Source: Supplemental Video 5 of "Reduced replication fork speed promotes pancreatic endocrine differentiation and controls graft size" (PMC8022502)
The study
The authors differentiate human pluripotent stem cells through pancreatic progenitors towards insulin-producing cells. They add compounds that interfere with DNA replication or the cell cycle, mainly the DNA polymerase inhibitor aphidicolin (APH), and examine differentiation, function and growth.

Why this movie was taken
It is one of six supplemental videos (1–6) cited for live imaging of insulin-GFP in progenitor clusters, with or without APH, starting on day 15 of differentiation, when APH was added. The caption and labels do not say whether this file is control or APH-treated. The cells are most likely the MEL1 human embryonic stem cell line with GFP reporting insulin expression (green). Single panel; the overlay reads 20x, Mono, Beacon 2 of 6. The printed clock runs from 00:00:08 to 102:29:55 at interval 206 of 217, so about 30 min per frame. No scale bar; incubator readings are printed below.

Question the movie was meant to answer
Does the insulin-GFP signal in the cluster change over time from day 15, and if so when, where and how much?

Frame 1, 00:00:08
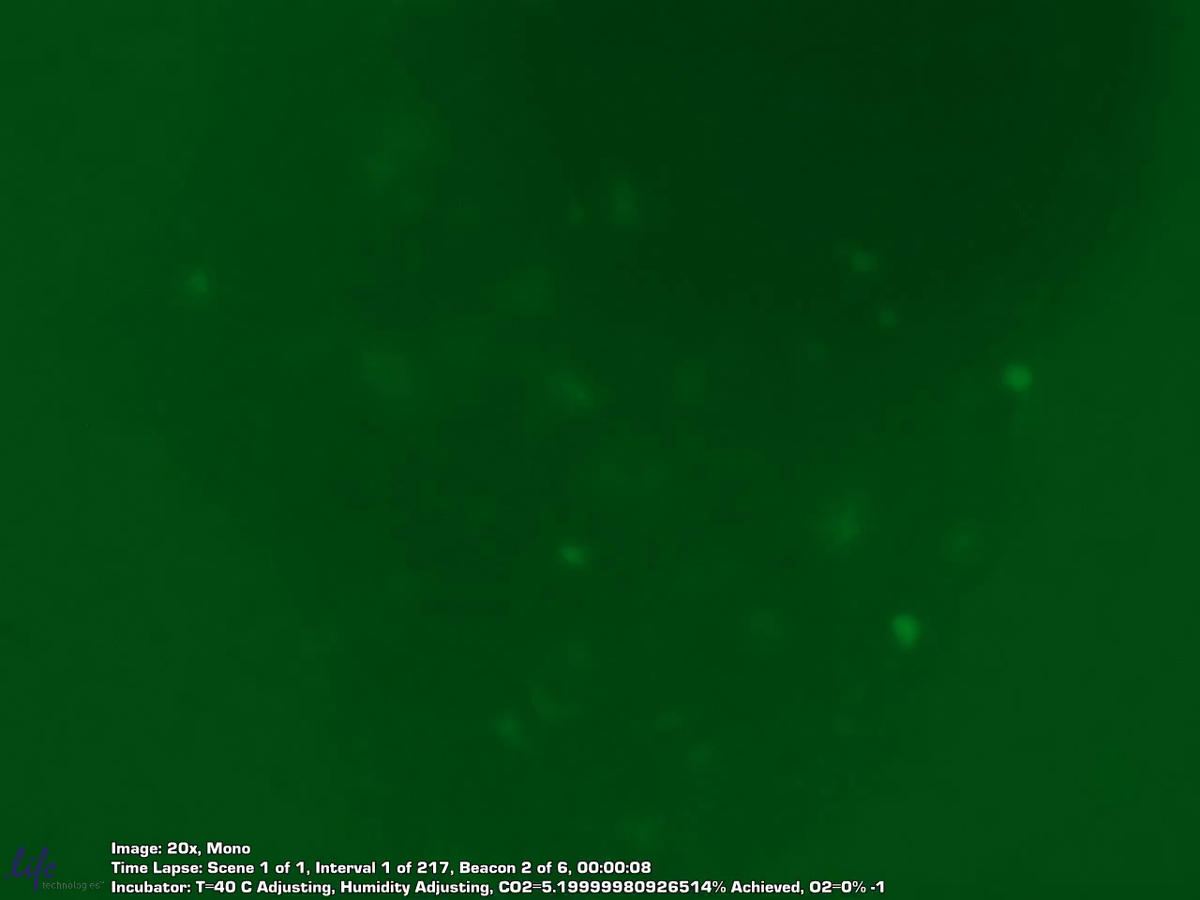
The tissue is a cluster of stem-cell-derived pancreatic progenitors at about day 15, already attached and spread: a tapered sheet with a denser, rounded mound over its upper part. Both exclude the faintly fluorescent medium, so they look darker than it, the mound most. The cells probably mostly express PDX1 and NKX6.1, as such cultures do in other work. In these cells, a pulse of NEUROG3 normally drives cell-cycle exit and switches on endocrine genes, including NEUROD1 and eventually insulin. GFP probably sits in the insulin locus, as in MEL1 cells [PMC10047077]. Because it must be made and mature and then lasts for many hours or longer, GFP lags behind activation and does not measure insulin secretion.

The experiment asks whether slowing DNA replication with aphidicolin, which blocks replicative polymerases, alters how many progenitors commit to the endocrine fate. This file does not say whether the cluster was treated.

At the start, only a small minority of cells have activated insulin: about two dozen GFP-positive cells lie scattered through the tissue. Two near the margin are bright and compact, while most are dim and blurred, either because they express less reporter or because they lie deeper, out of focus. Their isolation suggests that cells commit individually rather than as one coordinated domain. They could be new beta-like cells or polyhormonal cells, which GFP alone cannot distinguish.

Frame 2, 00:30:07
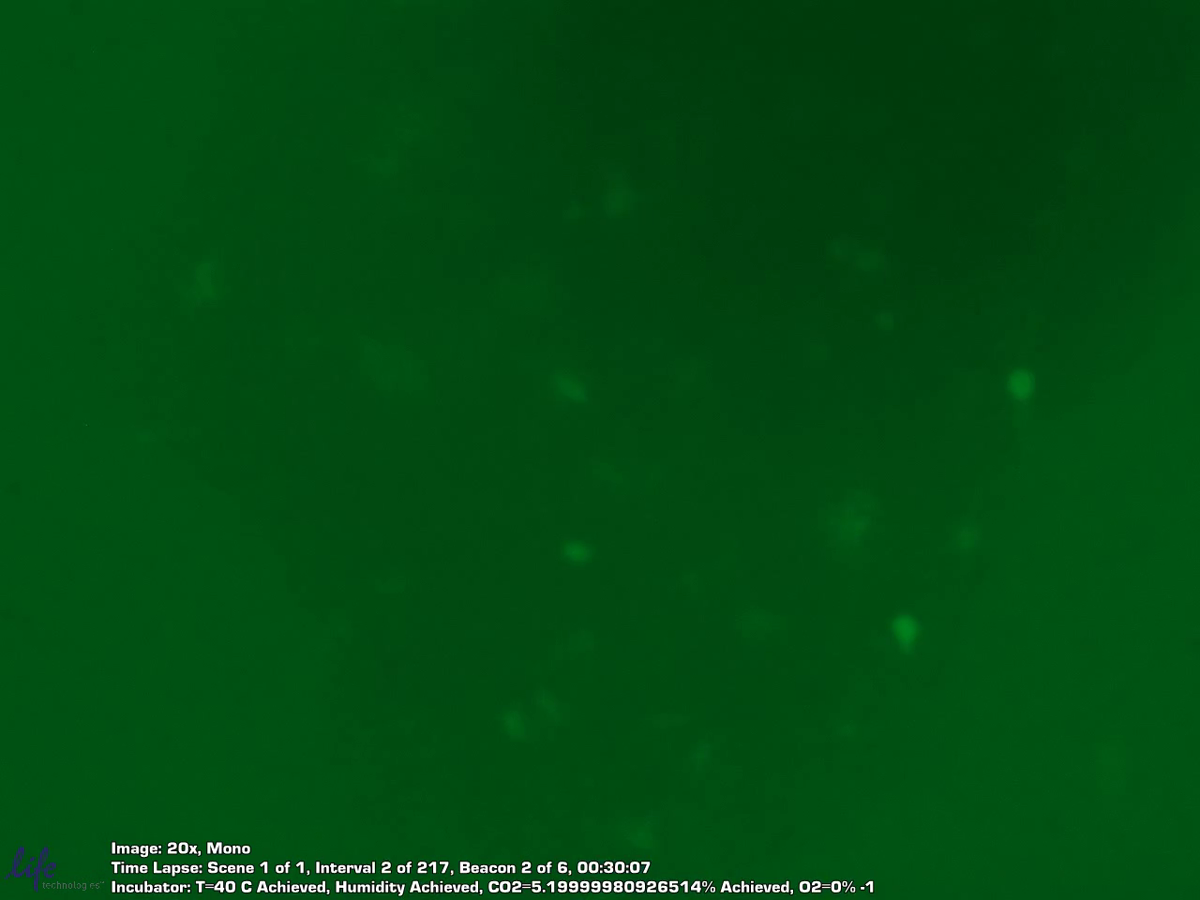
The cluster's insulin-expressing population has not visibly changed in this first half hour. The same scattered cells carry GFP, including the brightest two near the margin and the compact one deeper in, and no new cell has clearly switched on. This is expected even if some progenitors are committing now, because a newly activated insulin gene must be transcribed and translated, and the GFP must fold and mature, before a cell becomes detectable.

The labelled cells shift by less than about one cell width and not all in the same direction, so the cluster is probably settling or its cells are jostling slightly. Some dim cells blur, and one now looks like a faint pair, but a small focus change could explain both, so I would not call it division or reporter loss. The overall brightening includes the cell-free medium, so it is background rather than increased insulin-gene activity.

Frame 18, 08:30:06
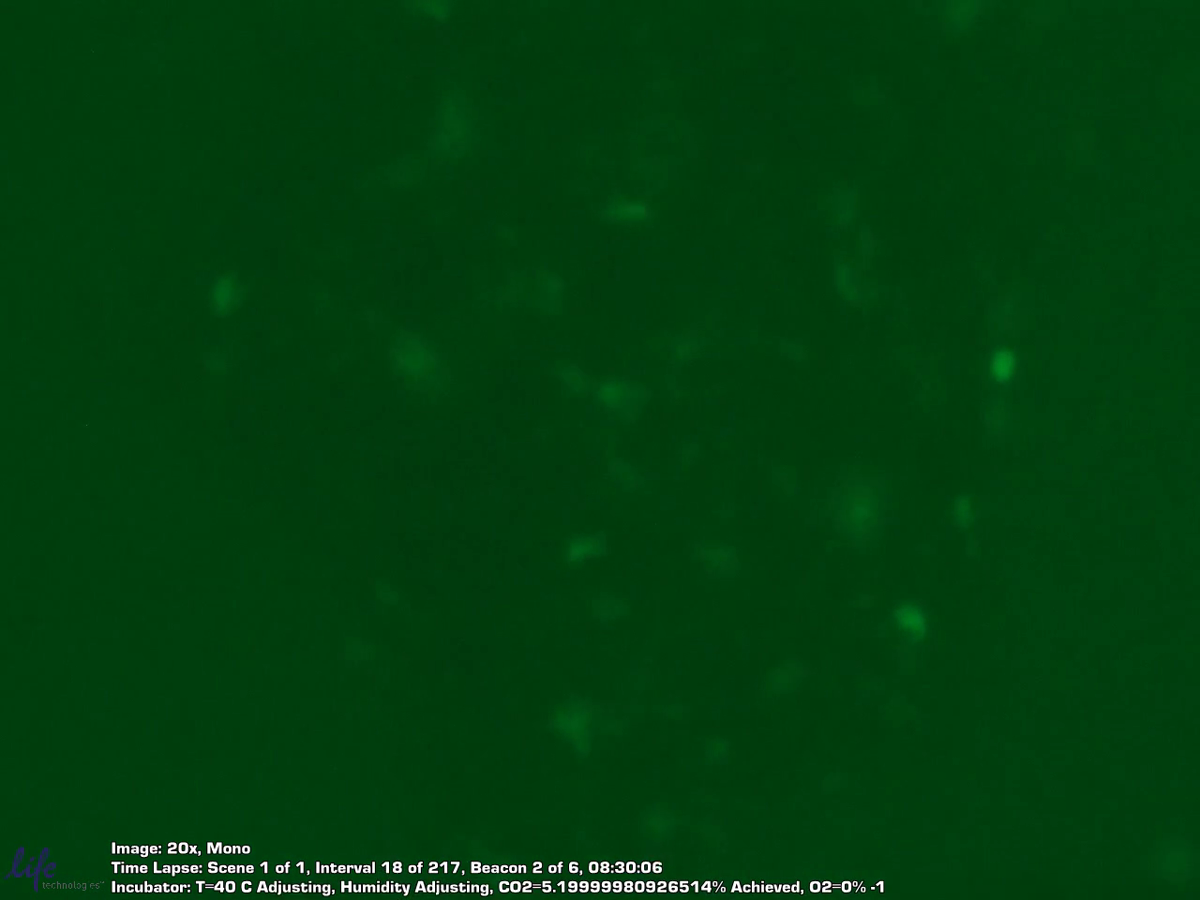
Two changes share these eight hours: the cluster's dense mound disappears from view, and GFP-positive cells slowly become more numerous. The mound's dark outline shrinks steadily from about 2 hours and is gone by about 6 hours, leaving a tapered sheet. The mound is probably flattening as its cells spread on the dish, although tilting or drifting out of view would look similar.

Insulin-gene activation is probably spreading cell by cell. Several more dim cells are detectable among the originals, especially in the upper and central tissue, with no wave or shared domain. Eight hours is long enough for newly made GFP to mature, so some may be progenitors that committed before or around the start. However, the medium dims by about a fifth and the mound uncovers part of the tissue, so some are probably existing cells that are now easier to see.

The early expressers persist without an obvious surge in reporter. The two brightest marginal cells remain single; the lower one stretches between about 2.5 and 6.5 hours, briefly narrow-waisted, then becomes compact again. Near the bottom, two neighbouring cells bend around each other and draw together. Such changes fit cells jostling or remodelling within living tissue. None shows a clear division, consistent with the cell-cycle exit known for endocrine cells, but this says nothing about aphidicolin treatment.

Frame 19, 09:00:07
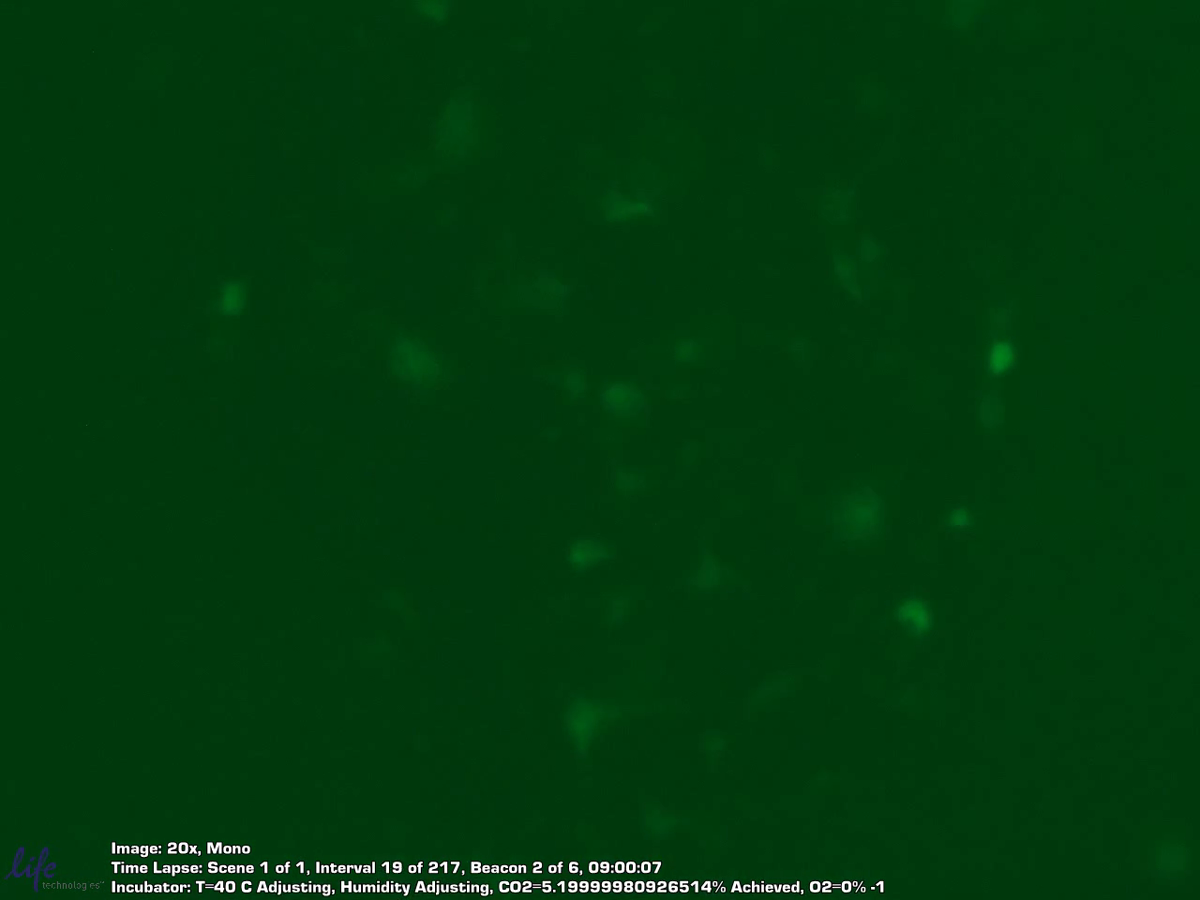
The insulin-expressing population is unchanged in this half hour. The same scattered cells carry GFP, no new cell has convincingly switched on, and the slightly darker background also covers cell-free medium, so it does not report a fall in insulin-gene activity.

What changes is cell shape. The lower bright marginal cell curves into a clearer crescent, its small neighbour goes from elongated to compact, and a dim central cell turns from a flat smear into a more upright, triangular form. Near the bottom of the cluster, one cell shows a faint streak to one side that could be a process. Because neighbouring cells change differently, whole-cluster rotation or a focus shift alone explains this poorly, although small tilts could contribute. Actin-driven remodelling is the likely cause: in the developing pancreas, newly committed endocrine cells loosen from the epithelium and move to aggregate. Here no cells have yet visibly joined. The crescent's notch is probably an indentation or a pressing unlabelled neighbour, not a division furrow.

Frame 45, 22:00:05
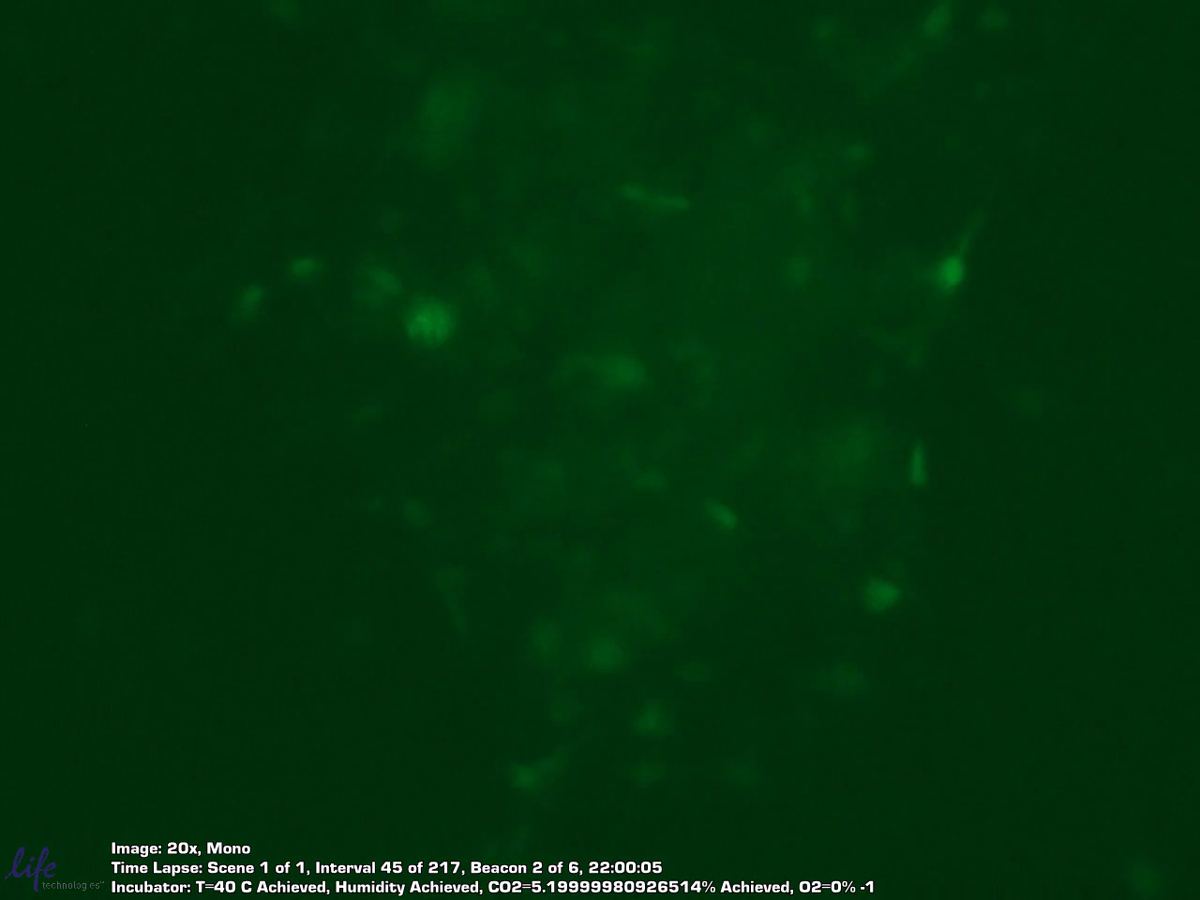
Insulin-expressing cells are active and in places briefly linked by thin processes, while GFP-positive cells become more numerous. Between about 13.5 and 16.5 hours, a compact central cell sends processes to both sides, forming with a lower cell and a patch above it a nearly continuous line, which then breaks up. In zebrafish, emerging endocrine cells make similar protrusions and narrow connections before clustering [PMC5818004]; contact is likely here, though overlap could mimic it.

More dim positive cells appear in the centre and lower part, and by 22 hours the tissue, at first darker than the medium, glows above it. That suggests added reporter, although the medium also darkens by about a quarter. One patch on the left becomes a bright, mottled body, through reporter accumulation, a move into focus or several cells gathering.

The brightest marginal cell travels about three cell widths, first trailing a process, then from about 18.5 hours extending one toward the opposite side. Its small neighbour stretches into a spindle, then shortens. Right-margin cells drift inward, so compaction or rotation may add to active migration.

At the left margin, one stretched signal draws out to a thin bridge and resolves into two spots by about 18.5 hours. That is slow for a division and shows no clear rounding, so a second cell switching on or separating is at least as likely.

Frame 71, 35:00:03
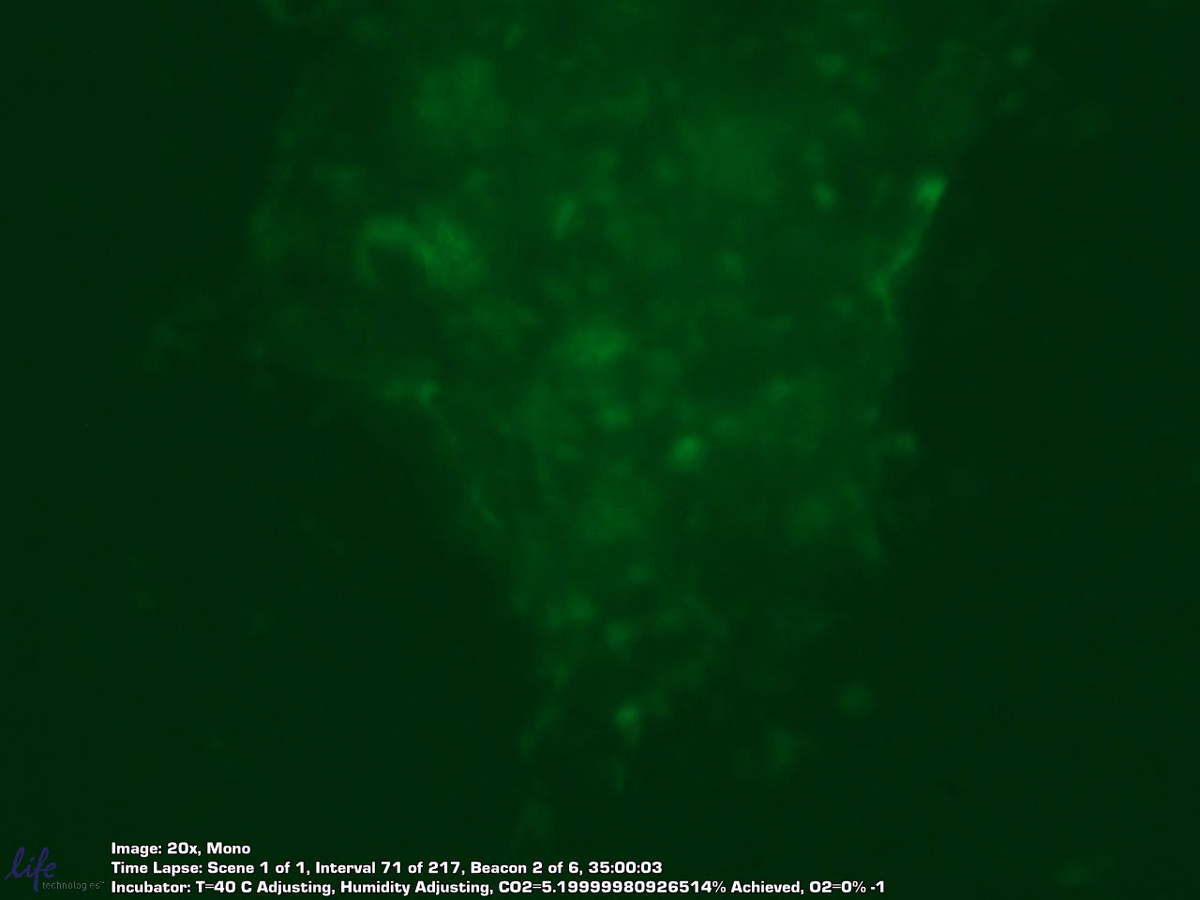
Many more cells in the cluster now report insulin-gene activity. GFP rises steadily, the tissue's signal above the medium growing more than twofold, until dim positive cells crowd the centre and lower part. The medium darkens slightly until about 28 hours and then holds constant while the rise continues, so background cannot explain it, though autofluorescence or focus may add to it. The new cells are interspersed with no advancing front, consistent with individual progenitors committing at different times.

The bright right-margin cell follows its leading process for about two cell widths by 28 hours, then slows. From about 24.5 hours a long strand trails behind it along the edge, but by about 31 hours a gap opens between the two and the strand's own bright body persists, so it is probably a second, stretched cell rather than a process. The mottled body on the left merges visually with a curved neighbour, then spreads and dims; cells may be aggregating, or moving out of focus. The lower right-margin cell also fades, which need not mean insulin shut-off.

The glow now outlines the whole tapered sheet, with concave, apparently taut edges, so it is probably adherent and under tension. Actomyosin is the usual source, although a related MEL1 protocol includes a ROCK inhibitor at this stage [PMC10047077], which would weaken it if present here.

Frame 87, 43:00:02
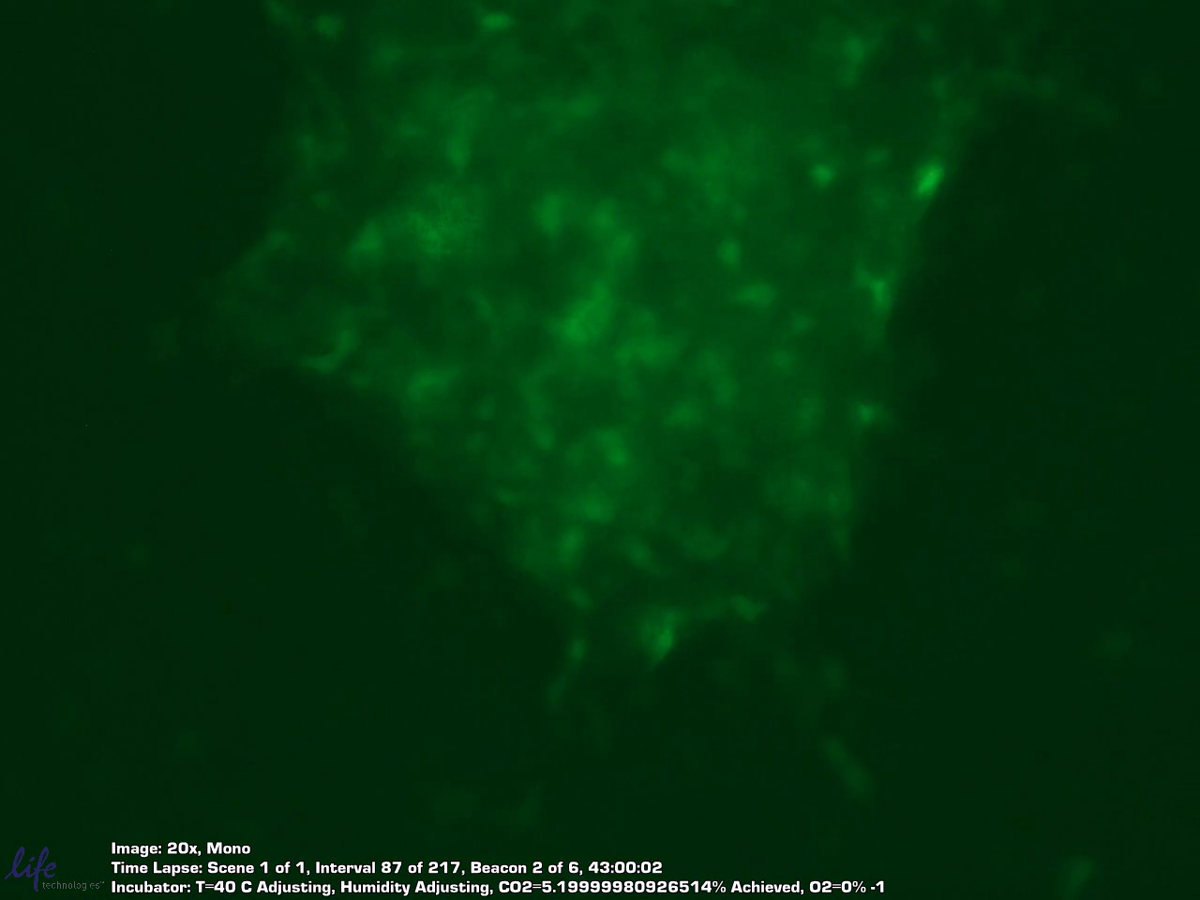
Two processes now seem to overlap: insulin-gene activity keeps rising, and the tissue is contracting. Dim GFP-positive cells become denser and brighter throughout the lower half, still interspersed, and the signal above the medium grows by more than half at a slowly quickening pace rather than in one burst. Cells packing together, or coming into focus, would also intensify the signal, so not all of the gain need be new commitment.

The lower tip is pulled steadily inward: its bright cell moves about two cell widths toward the centre, while thin strands and a few faint cells remain outside. The margin becomes smoother and more angular, as expected if tension shortens a tissue held at a few attachment points.

In the centre, a dim patch lengthens and by 43 hours is part of a curved chain of positive cells, possibly early endocrine aggregation, although overlap at different depths could look similar. On the right margin, the stretched cell behind the bright one stays a separate signal and shortens, while the bright cell becomes compact, so the two keep independent shapes.

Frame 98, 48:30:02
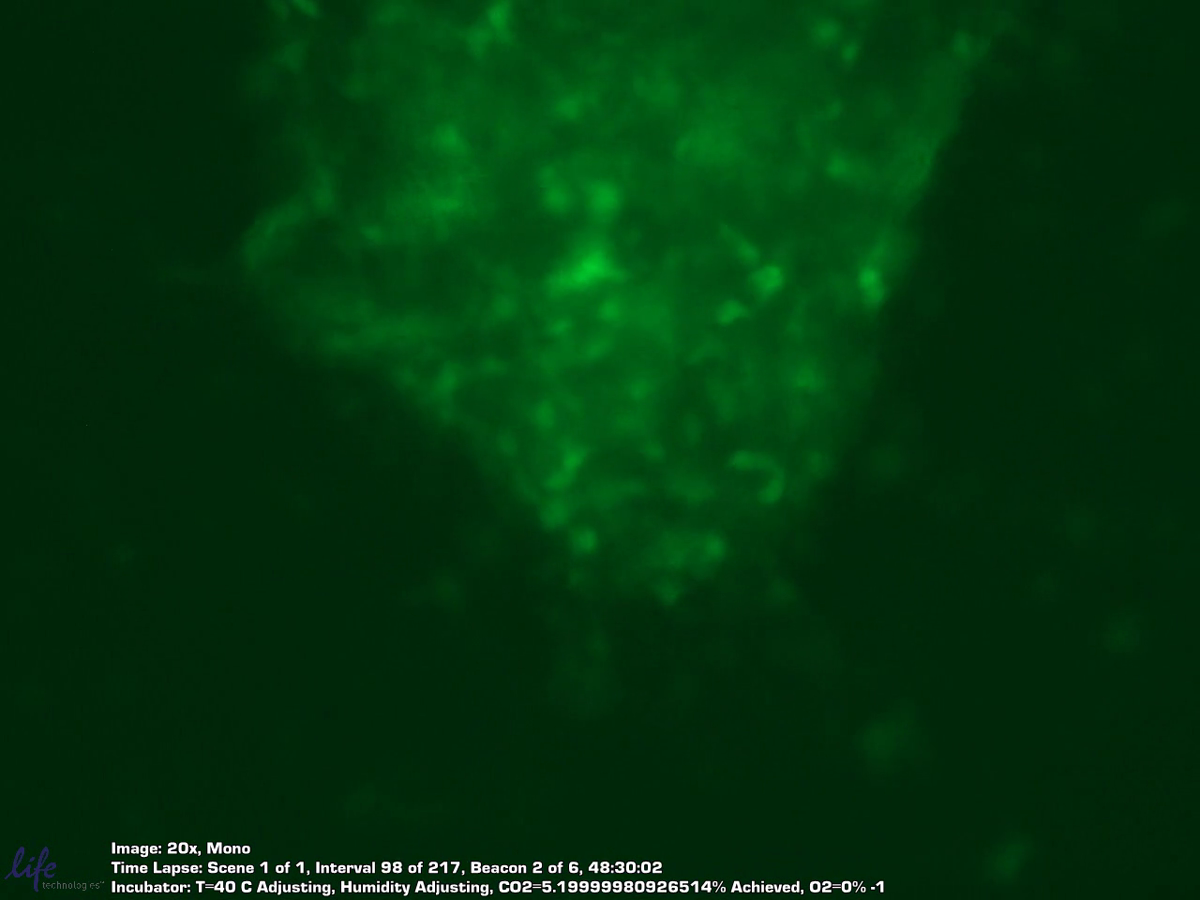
The tissue keeps contracting while its insulin-expressing cells rearrange locally and their reporter builds. The lower tip retreats steadily by about another two cell widths and the left corner also draws inward, consistent with continued shortening under tension. The faint cells and strand beyond the tip stay outside, blurring as they probably leave the focal plane.

The signal above the medium rises by about 40 per cent in the centre but less in the lower tissue, with no sudden jump. Continued GFP accumulation in cells already committed could account for this without a burst of new commitment. In the centre, the elongated patch becomes shorter, brighter and roughly triangular by about 46 hours and stays so, through local packing, rising reporter or better focus. The curved chain I described broke up by 44 hours into this patch and two separate cells beside it, so it was a loose or overlapping grouping rather than a stable aggregate.

Toward the right margin, three cells become distinct by 46 hours and remain close but separate, changing shape. Along that edge, the bright upper cell stretches and fades while a lower signal brightens, possibly through cell movement, though their identities are uncertain.

